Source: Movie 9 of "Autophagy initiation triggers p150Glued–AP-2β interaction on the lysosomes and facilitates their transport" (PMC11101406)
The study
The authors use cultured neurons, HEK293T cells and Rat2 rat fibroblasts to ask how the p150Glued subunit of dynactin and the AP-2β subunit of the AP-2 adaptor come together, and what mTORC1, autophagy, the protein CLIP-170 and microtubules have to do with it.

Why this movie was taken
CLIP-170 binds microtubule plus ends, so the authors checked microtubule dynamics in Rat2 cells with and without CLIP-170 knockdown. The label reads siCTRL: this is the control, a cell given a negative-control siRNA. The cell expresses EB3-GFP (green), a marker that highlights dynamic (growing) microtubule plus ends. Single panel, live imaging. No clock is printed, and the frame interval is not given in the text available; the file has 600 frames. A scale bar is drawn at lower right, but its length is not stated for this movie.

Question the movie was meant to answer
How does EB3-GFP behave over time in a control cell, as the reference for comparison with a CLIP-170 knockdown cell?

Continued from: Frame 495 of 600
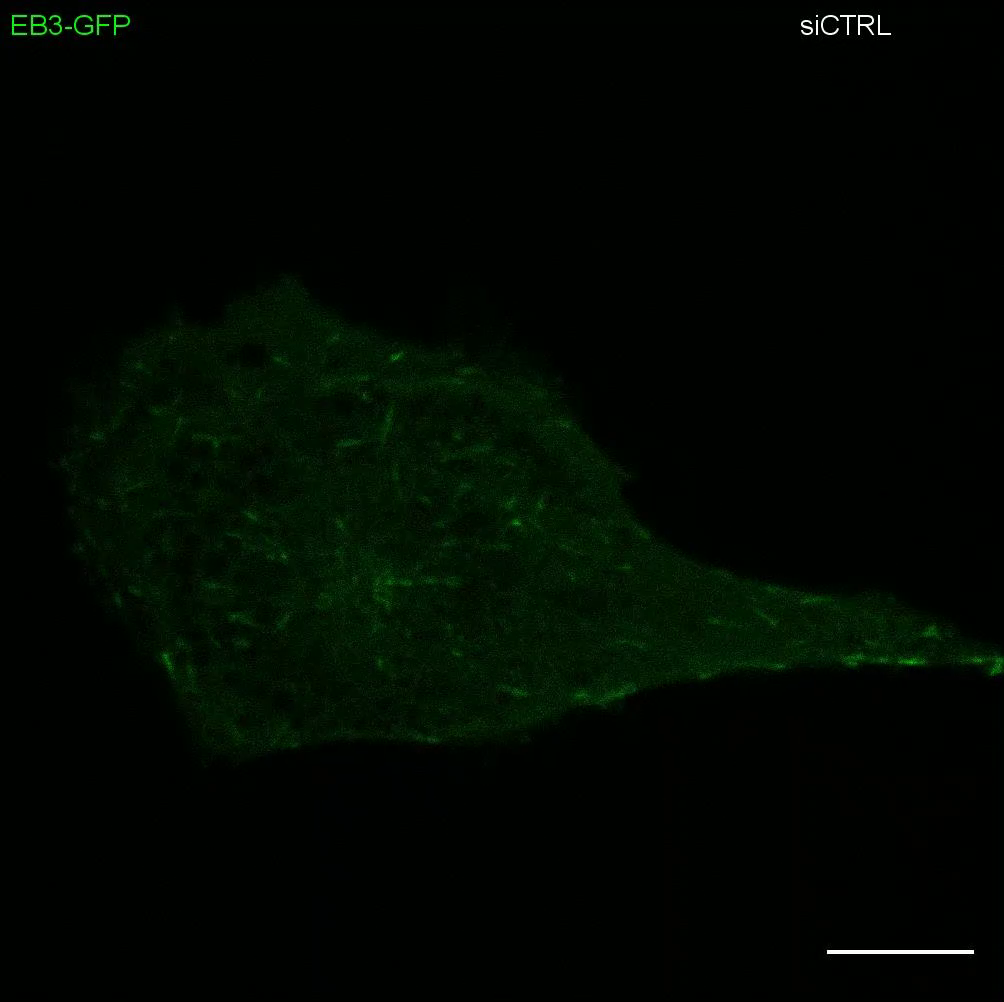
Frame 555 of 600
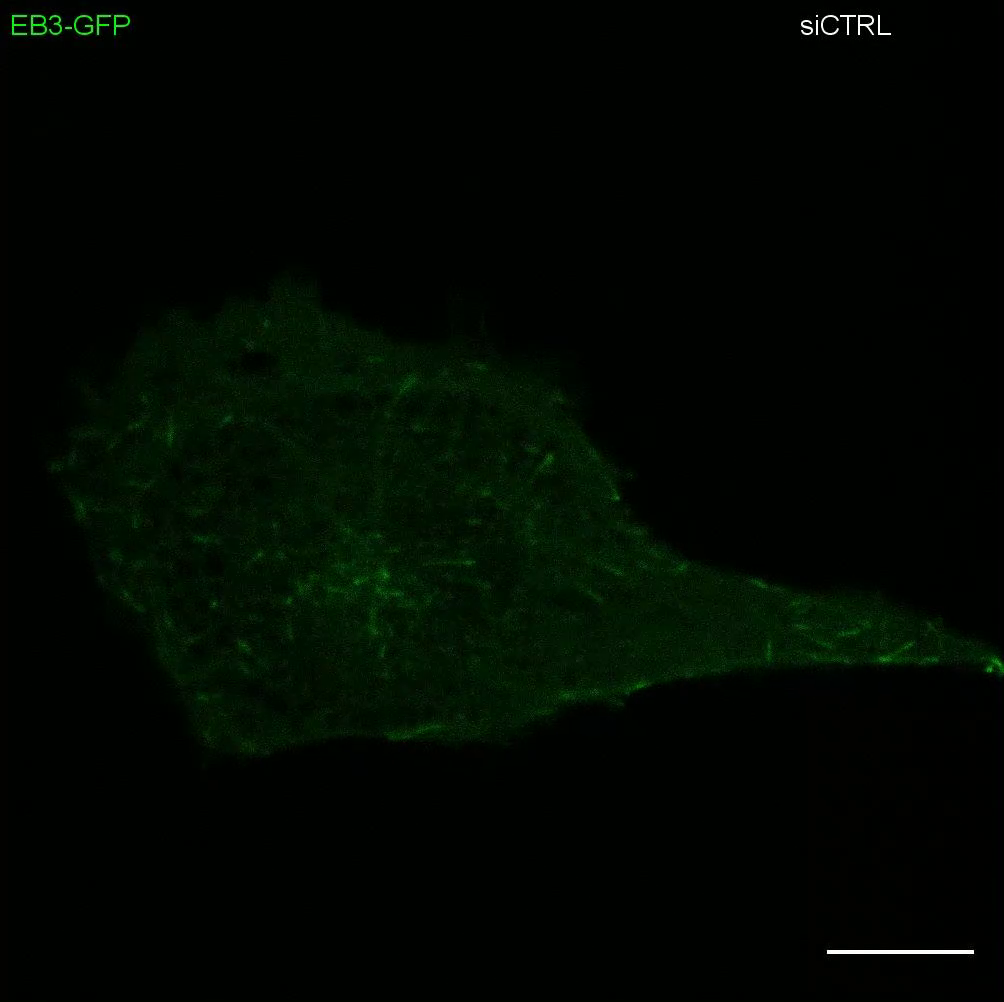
The aster refills strongly and then sends plus ends outward. Short EB3 comets crowd around the centrosomal region, then stretch into arms toward the process, the near margin and the side opposite the process. By the end they spread over a wider area around a persistent core. New plus ends therefore keep starting behind those already leaving, making this round more drawn out than a single synchronized release. The cytoplasm toward the far side holds fewer comets late on, and the far line fades, so a focal shift toward the centrosome could exaggerate the contrast.

Between focus and shoulder, beyond the EB3-poor oval, two or more streaks cross and a bright end creeps forward. Ends elsewhere in that region moved at ordinary pace, so this one may be held up locally. EB3 fills the slanted shoulder margin, then retreats to a spot beside the projection, repeating the earlier cycle. In the process, oblique comets multiply and one points almost straight at the near margin, so incoming ends still explore its width rather than only following its edge.

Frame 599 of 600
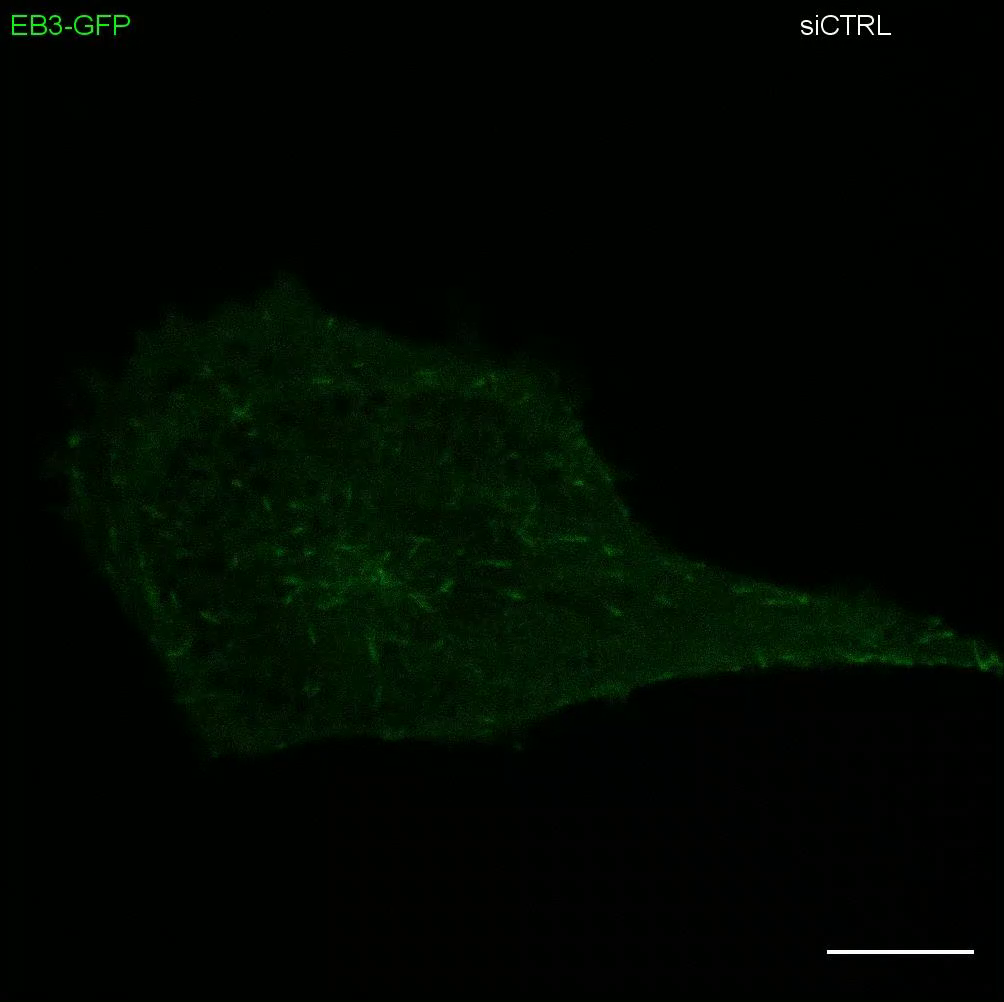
The control cell ends the movie still polymerizing microtubules at both its centre and its edges. EB3 comets first crowd the centrosomal region, then lengthen into arms toward the near margin, the process and the opposite side, while new comets keep the core occupied. This fits overlapping outgrowth better than discrete pulses.

Between focus and shoulder, the slow end creeps forward to the shoulder's edge, where its EB3 fades. Closer to the process, a V of EB3 opens as one arm extends steadily toward the process and the other barely moves, probably two ends diverging. A small crossing on the opposite side stays put, so ends may be stalling or meeting there. Comets reappear along the far line, suggesting its earlier loss was temporary.

The EB3-free hole is still large late in the interval, then collapses within about ten frames while neighbouring dark spots remain, so it probably closed or fused rather than leaving focus. With its overall shape kept and growth continuing, this cell provides a dynamic baseline, but only comparison with knockdown can show what CLIP-170 contributes.

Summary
The centrosomal region keeps starting microtubules in this Rat2 fibroblast, and their plus ends grow until they pause, shrink or turn at the cortex. EB3 binds the freshly added lattice, so each comet reports growth and fades when growth stops or the end leaves focus. The aster is active from frame 1 to 599 and stays in nearly the same place. Its output varies: a denser core (125), a sheaf toward the process (235), near-radial growth (299, 385) and later refilling (437, 555). About 87% of followed interior comets move outward; the rest grow inward or across, and can meet others head to head (35, 205, 263), so polarity is locally mixed. At the margins, shallow contact often turns ends along the edge (77, 155), while head-on arrivals stall or vanish (55, 155, 263). The cell keeps its overall shape, although its lower corner is gradually drawn in. Comets at the far line and on the side opposite the process dim by roughly a third to a half, while aster comets and the EB3 haze in the cell body hold steady. Bleaching alone would not do that; fewer or shorter peripheral comets, or a slow focal shift, fit better.

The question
In this control cell, EB3 forms many separate, short-lived comets that advance mainly outward, follow margins into the process and are continually replaced. Frames 15–77 show advance, loss and deflection; 125–155 and 385–437 show outgrowth from the aster; 599 shows growth persisting. A typical comet followed by tracking would cover the scale bar in about 150 frames (middle half of comets, 115–200). In the cell body it is quicker in the first quarter, about 120 frames, than later, about 165; in the process no clear change shows. Without a frame interval or bar length these are only relative speeds, and comet lifetime cannot be stated. EB3 does not mark shrinking microtubules, so catastrophe, pause and focal loss are hard to separate. In the companion movie labelled siCLIP-170 the aster is also active, and the same tracking gives speeds about three-quarters as high per frame. With one movie each, and no proof that the intervals match, that is a lead rather than an effect of CLIP-170.

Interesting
An EB3-poor oval lies between the focus and the shoulder, and plus ends run along its rim (437–495). A few ends beyond it creep (525–580), but as a group ends in this region are not measurably slower than elsewhere in the cell body. A large organelle or the underside of the nucleus could steer microtubules there. I am fairly sure of the oval and its rim comets, not of its identity. Imaging with nuclear, ER and mitochondrial markers would test it.

Ends follow the margins and an inner line along the far side, though some cross into the lamella (205, 437), and EB3 recurs at the shoulder's projection until late in the movie. Actin bundles or adhesions may guide and capture ends. I am fairly confident of the guidance, not of its basis. Imaging actin and paxillin, then mildly disrupting actin or depleting CLASPs or ACF7, would test it.

EB3 at the aster rises and falls (high near 125, 325 and 525, low near 235, 410 and 485), which could mean fluctuating nucleation or rescue. My confidence is low: no regular period appears, the centre fluctuates no more than other patches of cytoplasm, and outward waves are not detectable beyond chance. Volumetric imaging with γ-tubulin and tubulin markers would separate real rounds from noise and focus.

